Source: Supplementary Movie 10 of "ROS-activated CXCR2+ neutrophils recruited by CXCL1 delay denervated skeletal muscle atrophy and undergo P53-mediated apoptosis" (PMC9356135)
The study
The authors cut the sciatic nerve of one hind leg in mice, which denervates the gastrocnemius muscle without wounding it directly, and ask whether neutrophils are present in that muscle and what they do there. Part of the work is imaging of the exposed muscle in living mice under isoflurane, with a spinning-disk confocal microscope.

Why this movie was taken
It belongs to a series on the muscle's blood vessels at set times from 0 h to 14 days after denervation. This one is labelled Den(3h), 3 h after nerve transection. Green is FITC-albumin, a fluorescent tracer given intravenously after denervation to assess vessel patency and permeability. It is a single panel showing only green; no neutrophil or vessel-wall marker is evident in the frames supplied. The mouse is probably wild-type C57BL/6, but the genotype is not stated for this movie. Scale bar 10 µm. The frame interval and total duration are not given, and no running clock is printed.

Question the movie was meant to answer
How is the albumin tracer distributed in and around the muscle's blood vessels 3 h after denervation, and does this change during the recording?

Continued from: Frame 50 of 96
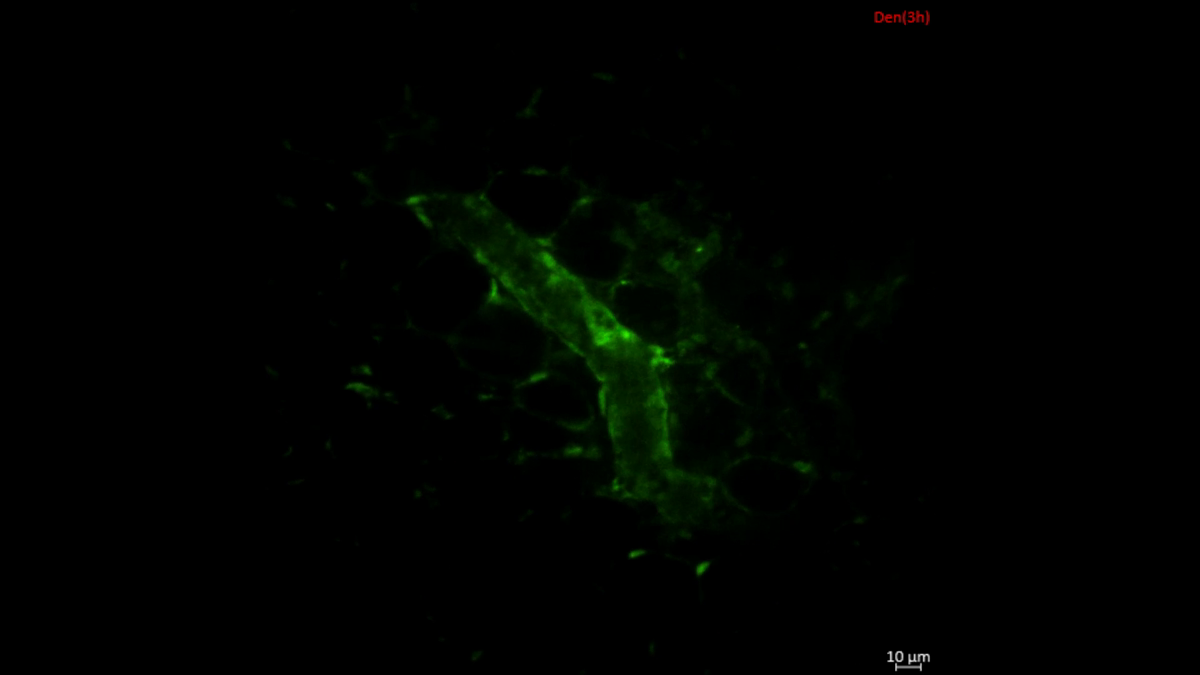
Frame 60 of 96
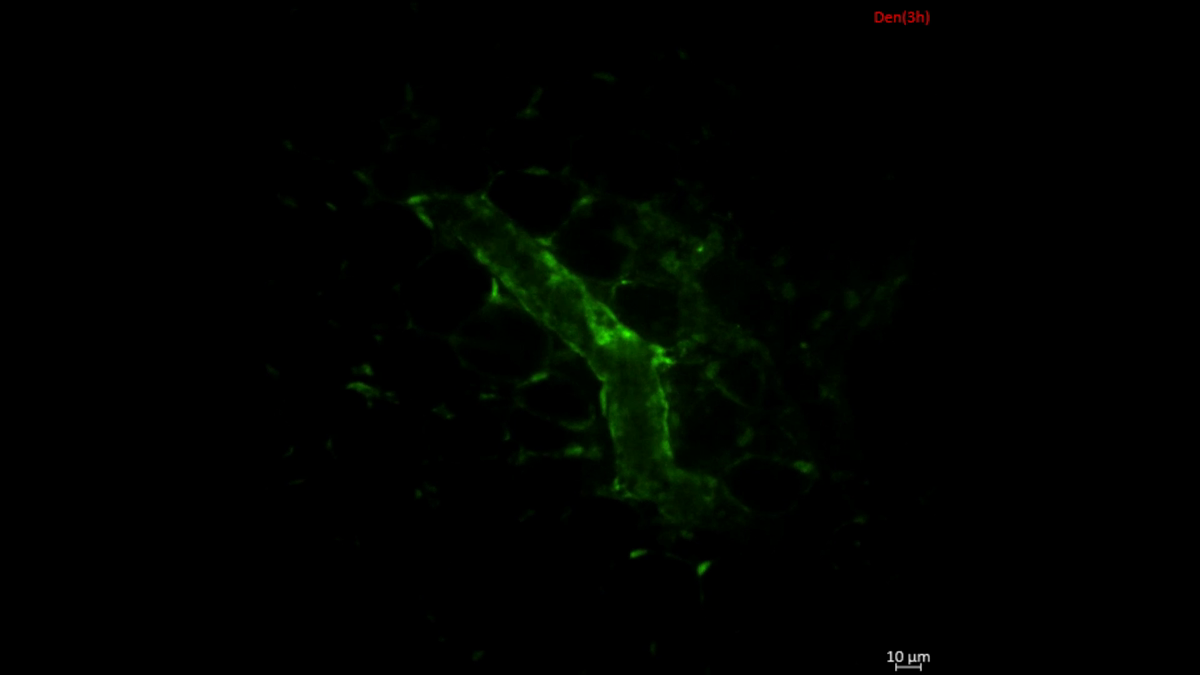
The albumin-excluding body in the oblique limb stays almost in place, moving less than about 1 µm over these ten frames. It survives the muscle shifts at frames 50 and 57, so it is not a passing focus effect. The lumen signal below the bend keeps fluctuating meanwhile by about a fifth, so blood is probably moving past a cell that adheres to the wall. Firm adhesion would suit a leukocyte, but nothing here identifies it.

The vessel did not otherwise change how it handles albumin: no FITC-albumin builds up beside the wall or around the cluster at the bend, and the neighbouring dark profiles stay dark. The wall layer is crisp again soon after frame 50, softens briefly near frame 57, and ends slightly less sharp, probably through slow drift of the tissue.

In the oval patch, thin albumin-containing bridges again divide the dark space, without separating vacuoles from a folded nucleus. The coarser mottling just inside the wall of the oblique limb keeps much the same places, which favours endothelium cut at a glancing angle over plasma gaps between moving cells.

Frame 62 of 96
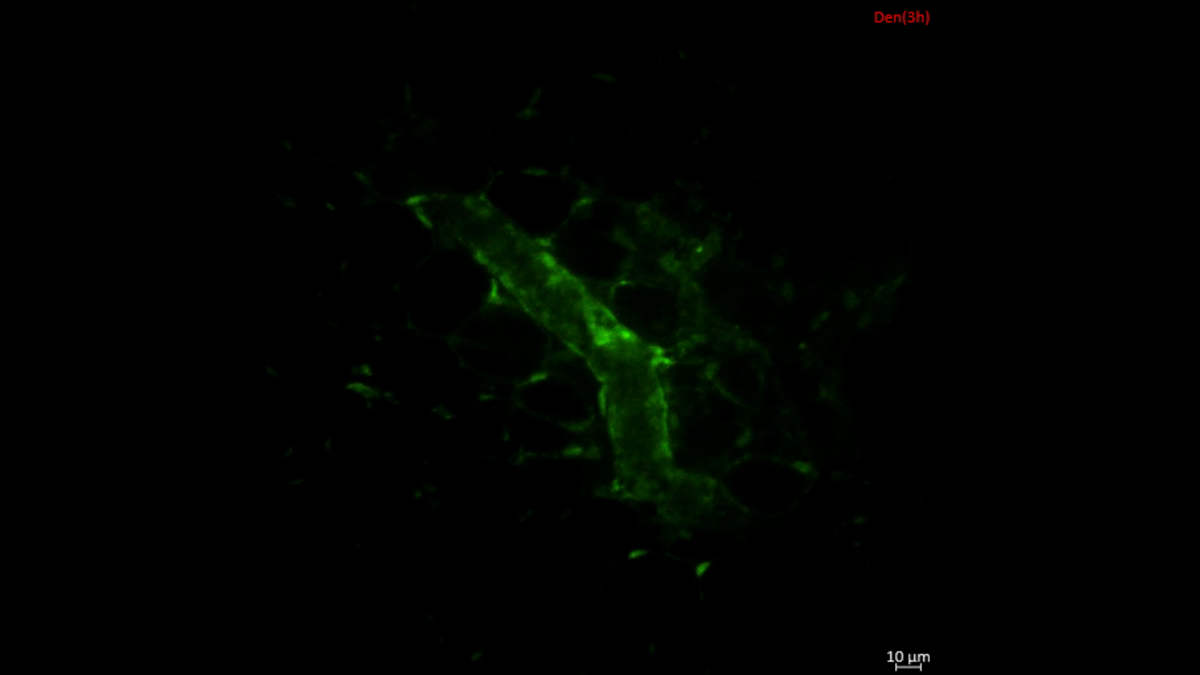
The albumin-excluding body in the oblique limb is displaced about 1 to 2 µm away from the bend and loses contrast over these two frames. It was starting to shift by frame 61, before the muscle's depth change at frame 62, so it is probably beginning to creep along the wall, although the depth change also affects how it looks.

No FITC-albumin gathers beside the wall or around the cluster at the bend, and the neighbouring dark profiles stay dark. At frame 62 the wall layer softens along the oblique limb and nearby tissue structures soften or shift slightly with it, repeating the regular muscle movement. Below the bend, the mottled patch on the wall's inner side broadens as the thin wall line fades, much as at frame 50. That repeat supports a fixed, albumin-holding endothelial sheet curving through the focal plane. The oblique limb's lumen looks fuller, but this is within its usual fluctuation and is not evidence of tracer arriving. In the oval patch, the dark spots blur without the patch moving, leaving its identity open.

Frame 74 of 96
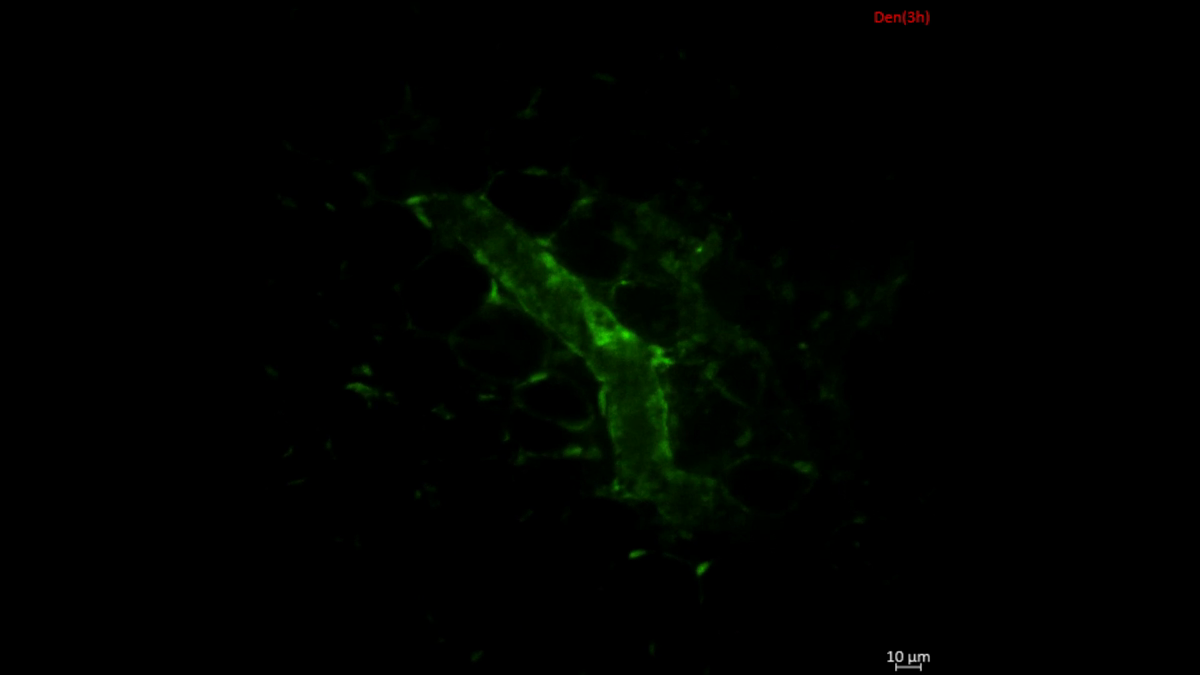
The albumin-excluding body in the oblique limb moves about 5 µm farther from the bend, most of it by frame 67, then slows again. The place it occupied fills with tracer at the plasma level, which confirms that it is a separate object and not part of the wall. A slow, stop-and-start course suits a leukocyte crawling on the endothelium, but a loosely held red cell pushed by flow could move like this, and one track does not give the flow direction.

No FITC-albumin gathers beside the wall, around this body's path or around the cluster at the bend, and the neighbouring dark profiles stay dark. The tissue tracer on the cluster's side fades slightly instead of brightening.

Below the bend, the wall's thin albumin-rich line gives way in the last frame to the broader mottled patch on its inner side, as at frames 50 and 62. This return to the same place strengthens the case for fixed endothelium holding albumin, seen at slightly different depths as the muscle moves. The oval patch keeps its place and divided dark space.

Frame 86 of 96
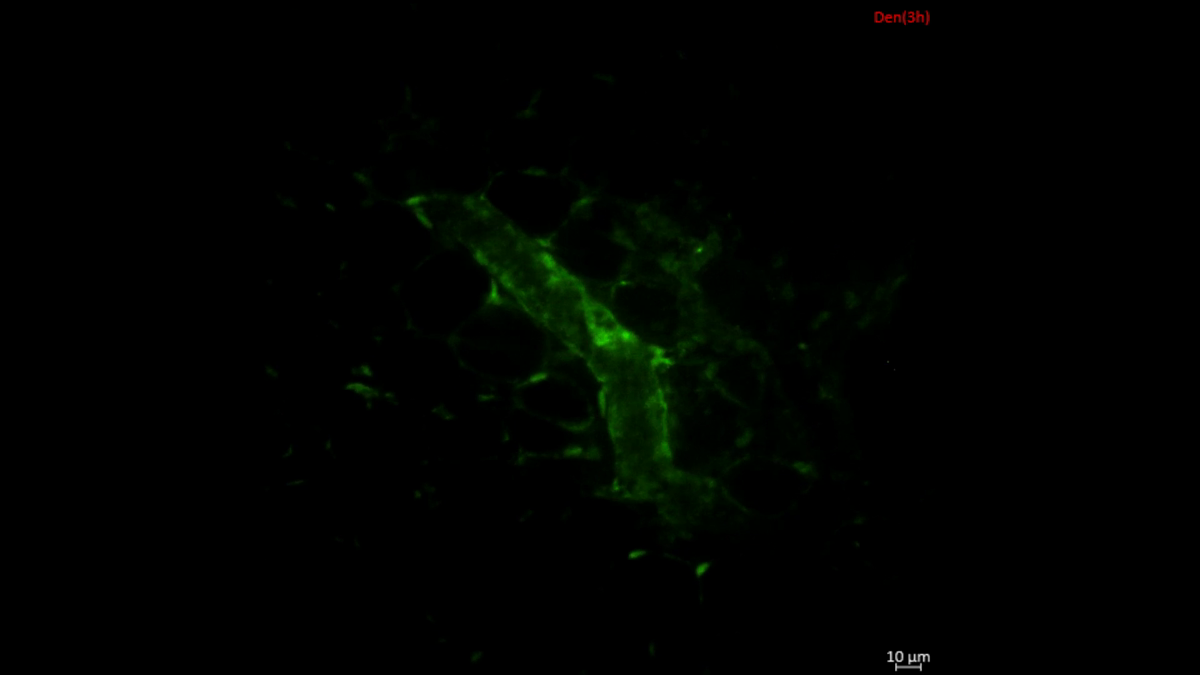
The albumin-excluding body in the oblique limb is last seen clearly near frame 77 and is gone by about frame 80, when tracer at the plasma level fills its place. It had crept about 8 µm away from the bend since it appeared at frame 45. It probably detached or left the focal plane; no albumin-excluding body appears in the tissue beside it, so crossing of the wall is not shown.

No FITC-albumin gathers beside the wall or around the cluster at the bend, and the neighbouring dark profiles stay dark. Any leak at this stage is therefore still too small or slow to build up within the recording, although albumin that crossed before imaging began could already be held in the wall and tissue cells.

Below the bend, the albumin-rich wall layer sharpens to a thin line, softens briefly near frame 79, and softens again by frame 86 as nearby tissue structures blur, repeating the earlier focus cycle without any lasting endothelial change. In the oval patch, the divided dark space persists and the patch does not crawl.

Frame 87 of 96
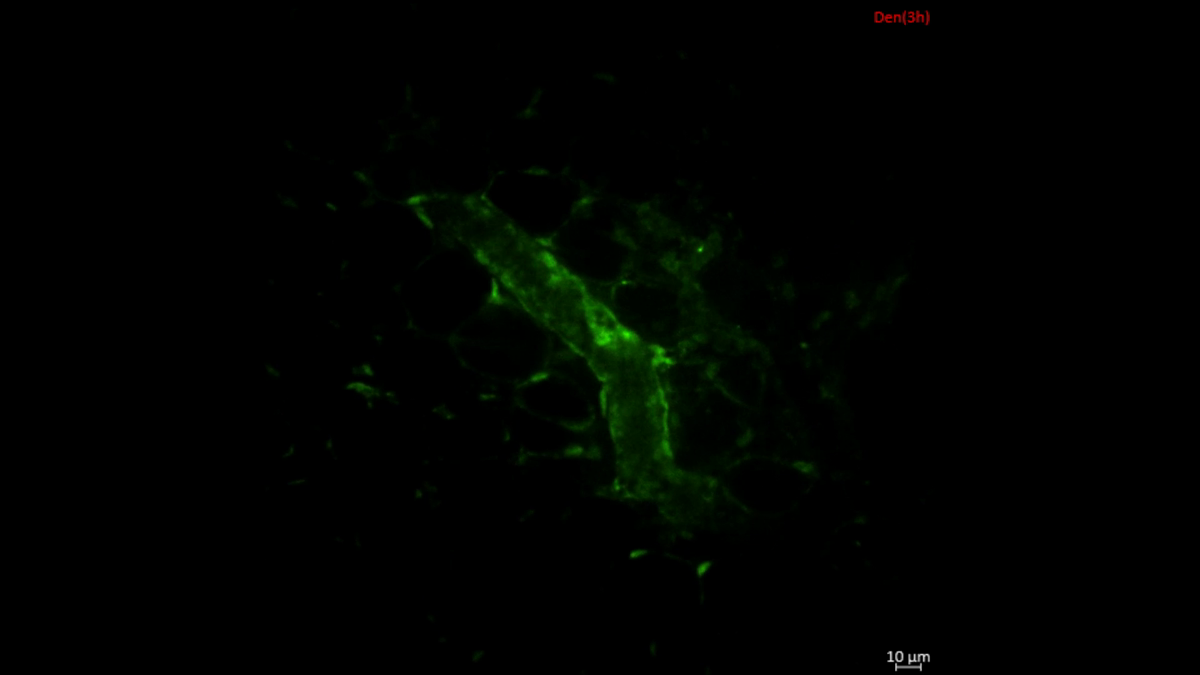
The vessel did not visibly change how it handles albumin in this single frame step: no FITC-albumin gathers beside the wall or around the cluster at the bend, and the neighbouring dark profiles stay dark. The wall returns to a thin, albumin-rich line below the bend as the mottled patch on its inner side narrows, and small tissue structures sharpen with it, so the muscle has probably moved back into focus.

The opposite wall, just before the bend, sharpens into a similar thin line at the same moment. Both sides of the vessel therefore hold albumin in a thin layer, as expected of uptake along the endothelium or trapping just beneath it, and not of one local leak site. Vessel width is unchanged, so there is no sign of constriction or dilation.

In the oval patch, the dark spots and their bridges become clearer without the patch moving, leaving its identity open.

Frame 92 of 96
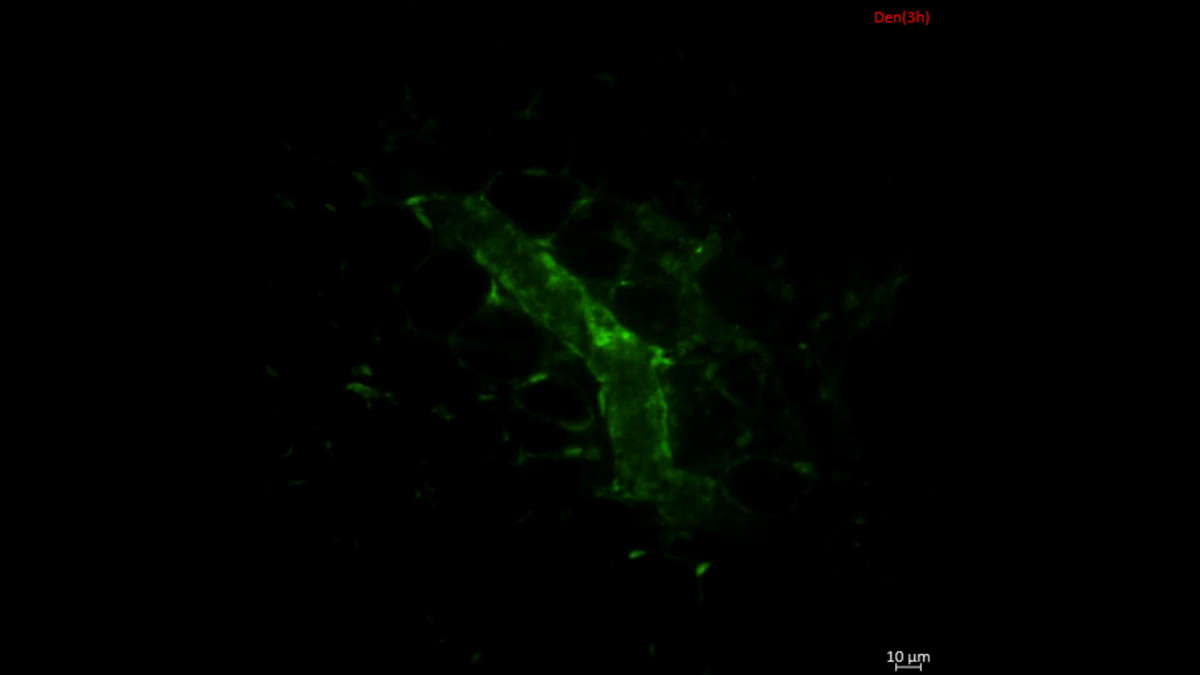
The vessel did not visibly change how it handles albumin over these five frames: no FITC-albumin gathers beside the wall or around the cluster at the bend, and the neighbouring dark profiles stay dark. Below the bend, the wall line stays fairly crisp, then softens by frame 92 as the mottled patch on its inner side broadens again, repeating the earlier focus cycle.

The lumen below the bend becomes 10 to 20% fuller from about frame 89, before the wall softens, so blurred wall light does not explain it. The peak is slightly above any earlier level. More plasma relative to red cells is the likelier cause, because the wall and tissue do not gain tracer with it.

The persistent wall layer has another possible source that I had not raised: in other vessels, plasma proteins adhere within the glycocalyx on the endothelium's inner surface (PMC6337861). This view cannot separate that from endothelial uptake or trapping beneath the cells. The oval patch stays in place, its internal bridges fainter.

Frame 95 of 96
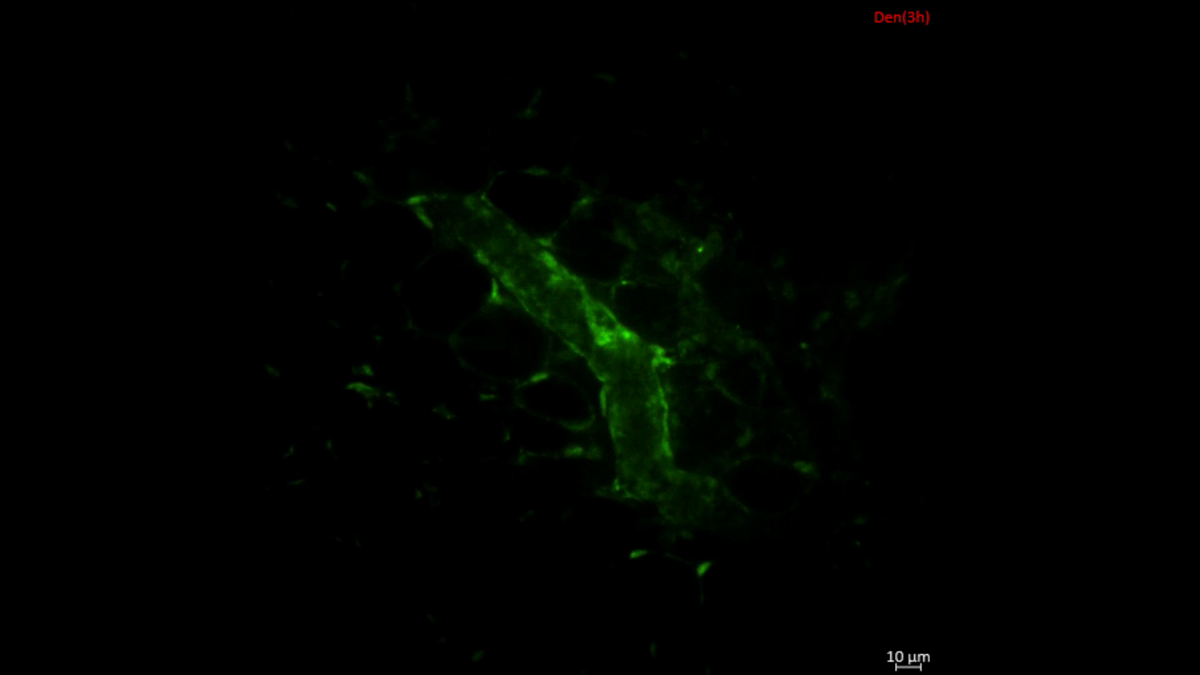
The vessel did not visibly change how it handles albumin over these three frames: no FITC-albumin gathers beside the wall or around the cluster at the bend, and the neighbouring dark profiles stay dark. The wall below the bend returns to a thin, albumin-rich line as the muscle comes back into focus. The lumen below the bend falls back by about a fifth at frame 95, so the rise I noted earlier was a passing change in its plasma and red-cell content, not new tracer staying in the vessel.

In the oval patch, a thin albumin-rich rim again closes off the dark space on the tissue side, as it has in the sharper frames since the start. The cell therefore probably lies within or against the wall, which suits an endothelial or perivascular cell, though a leukocyte lodged there could look alike.

Near the end of the recording, the tracer distribution is steady, with no growing leak. This one vessel does not show whether its wall and tissue tracer depend on denervation.

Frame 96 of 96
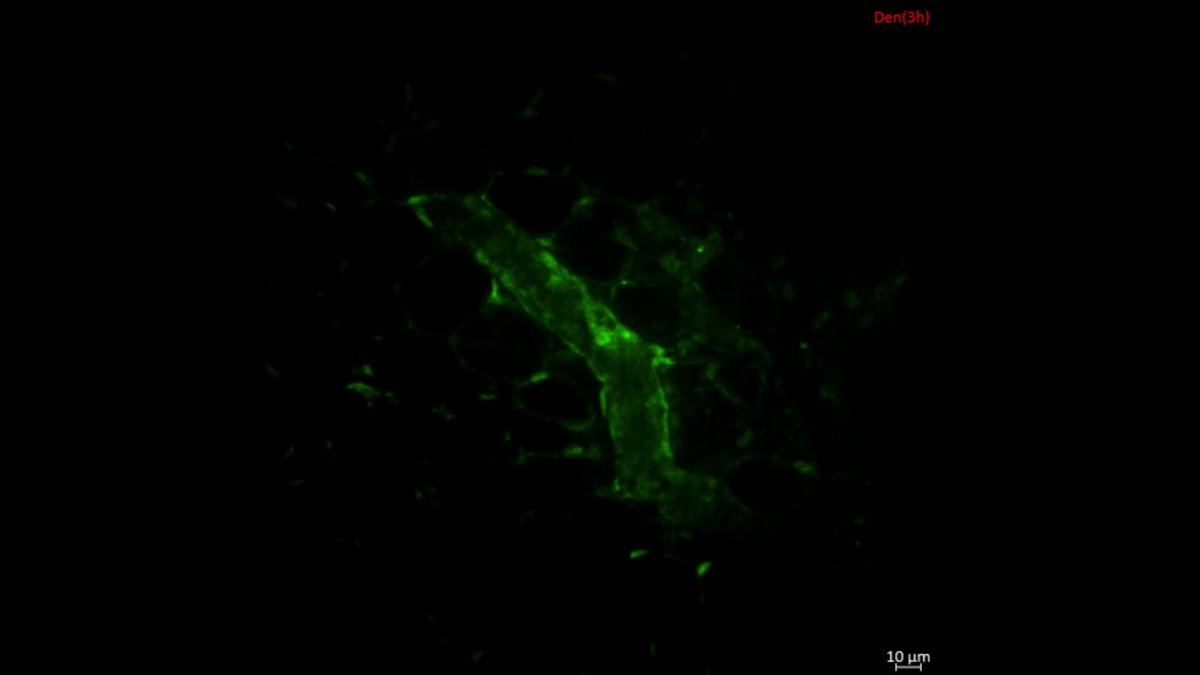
The vessel did not visibly change how it handles albumin in this last frame step: FITC-albumin does not spread from the wall or the cluster at the bend, and vessel width is unchanged. The wall below the bend stays a thin line. The lumen there regains about a fifth of its tracer in this one step while the wall hardly changes, one more sign that its mix of plasma and red cells is changing. In the oval patch, the tissue-side rim and internal bridges persist, which supports a stationary cell in or against the wall without identifying it.

The lumen holds little tracer relative to the wall, so a slow leak would add little light, and steady loss balanced by drainage or uptake could look just as still. The faint, diffuse tracer in tissue on the cluster's side may be albumin that crossed before recording, or out-of-focus capillaries. The movie therefore shows a steady distribution 3 h after denervation, with no burst of leakage and probably with blood still moving, but it does not establish an intact barrier or measure flow.

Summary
A vessel about 25 µm wide, probably a venule, runs through the exposed gastrocnemius 3 h after denervation. Endothelium normally holds most albumin in plasma, passing a little across by vesicles or between cells. Here FITC-albumin is dim in the lumen and stronger in a thin, broken wall layer, in wall patches, in a cluster at the bend and in small bodies in the tissue. Uptake by resident cells, binding to the glycocalyx or trapping in the wall could each produce this.

From frame 1 to frame 96 (the frame interval is unknown), vessel width did not change, no tracer cloud formed, and the neighbouring dark profiles stayed dark. The muscle shifted by about a quarter of a micrometre every six frames or so, probably with breathing, briefly turning the thin wall line into a broader mottled patch (frames 50, 62, 74 and 86). The lumen's tracer fluctuated by several percent between frames, far more than wall or tissue of similar brightness, so blood was probably moving. A body about 5 µm across that excludes tracer appeared in the oblique limb at frame 45, stayed nearly still until about frame 60, crept about 8 µm away from the bend, and was gone by about frame 80.

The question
The movie answers this partly. It clearly shows where the tracer is: more in the wall and discrete patches than in the lumen, with faint diffuse tracer in the tissue on the cluster's side. There is no growing leak: tissue beside the wall keeps its signal, and the diffuse tracer fades by about a tenth. The cluster also dims by about 15% while bodies on the opposite side brighten, which suits slow tilt or drift better than redistribution.

It does not establish an intact barrier. Albumin may have crossed before recording, and a slow leak from such a dim lumen could go unseen. Lumen fluctuation supports patency but gives no speed or direction. The 0 h movie, of a different vessel, also shows brighter strips along the vessel and tracer-rich bodies between rounded profiles, so these features need not come from denervation.

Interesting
The creeping body is probably a blood cell held at the wall, perhaps a leukocyte; I am fairly confident that it moved, but not of its identity. Ly6G and red-cell labels with a known frame interval would test this, and sham muscle would show whether such cells are more frequent after denervation.

The wall holds more albumin than the lumen. Endothelial uptake is my leading guess, with moderate confidence; glycocalyx binding, trapping or a largely cleared plasma tracer could contribute. Co-injecting a large dextran, labelling endothelium and glycocalyx, and imaging from the moment of injection would separate these.

The stationary patch keeps its divided dark space from frame 1 to frame 96. It is probably an albumin-loaded endothelial or perivascular cell with a nucleus or vacuoles. Nuclear dye, CD31 and macrophage labels with a z-stack would test this.

The dark profiles are rounded, about 30 µm across, whereas fibres in the 6 h movie run as long bands, with rounded cells only around the vessel. They are probably fat cells, so this vessel may lie in connective tissue instead of among denervated fibres. My confidence is moderate. A lipid dye and second-harmonic imaging of myosin would distinguish them.

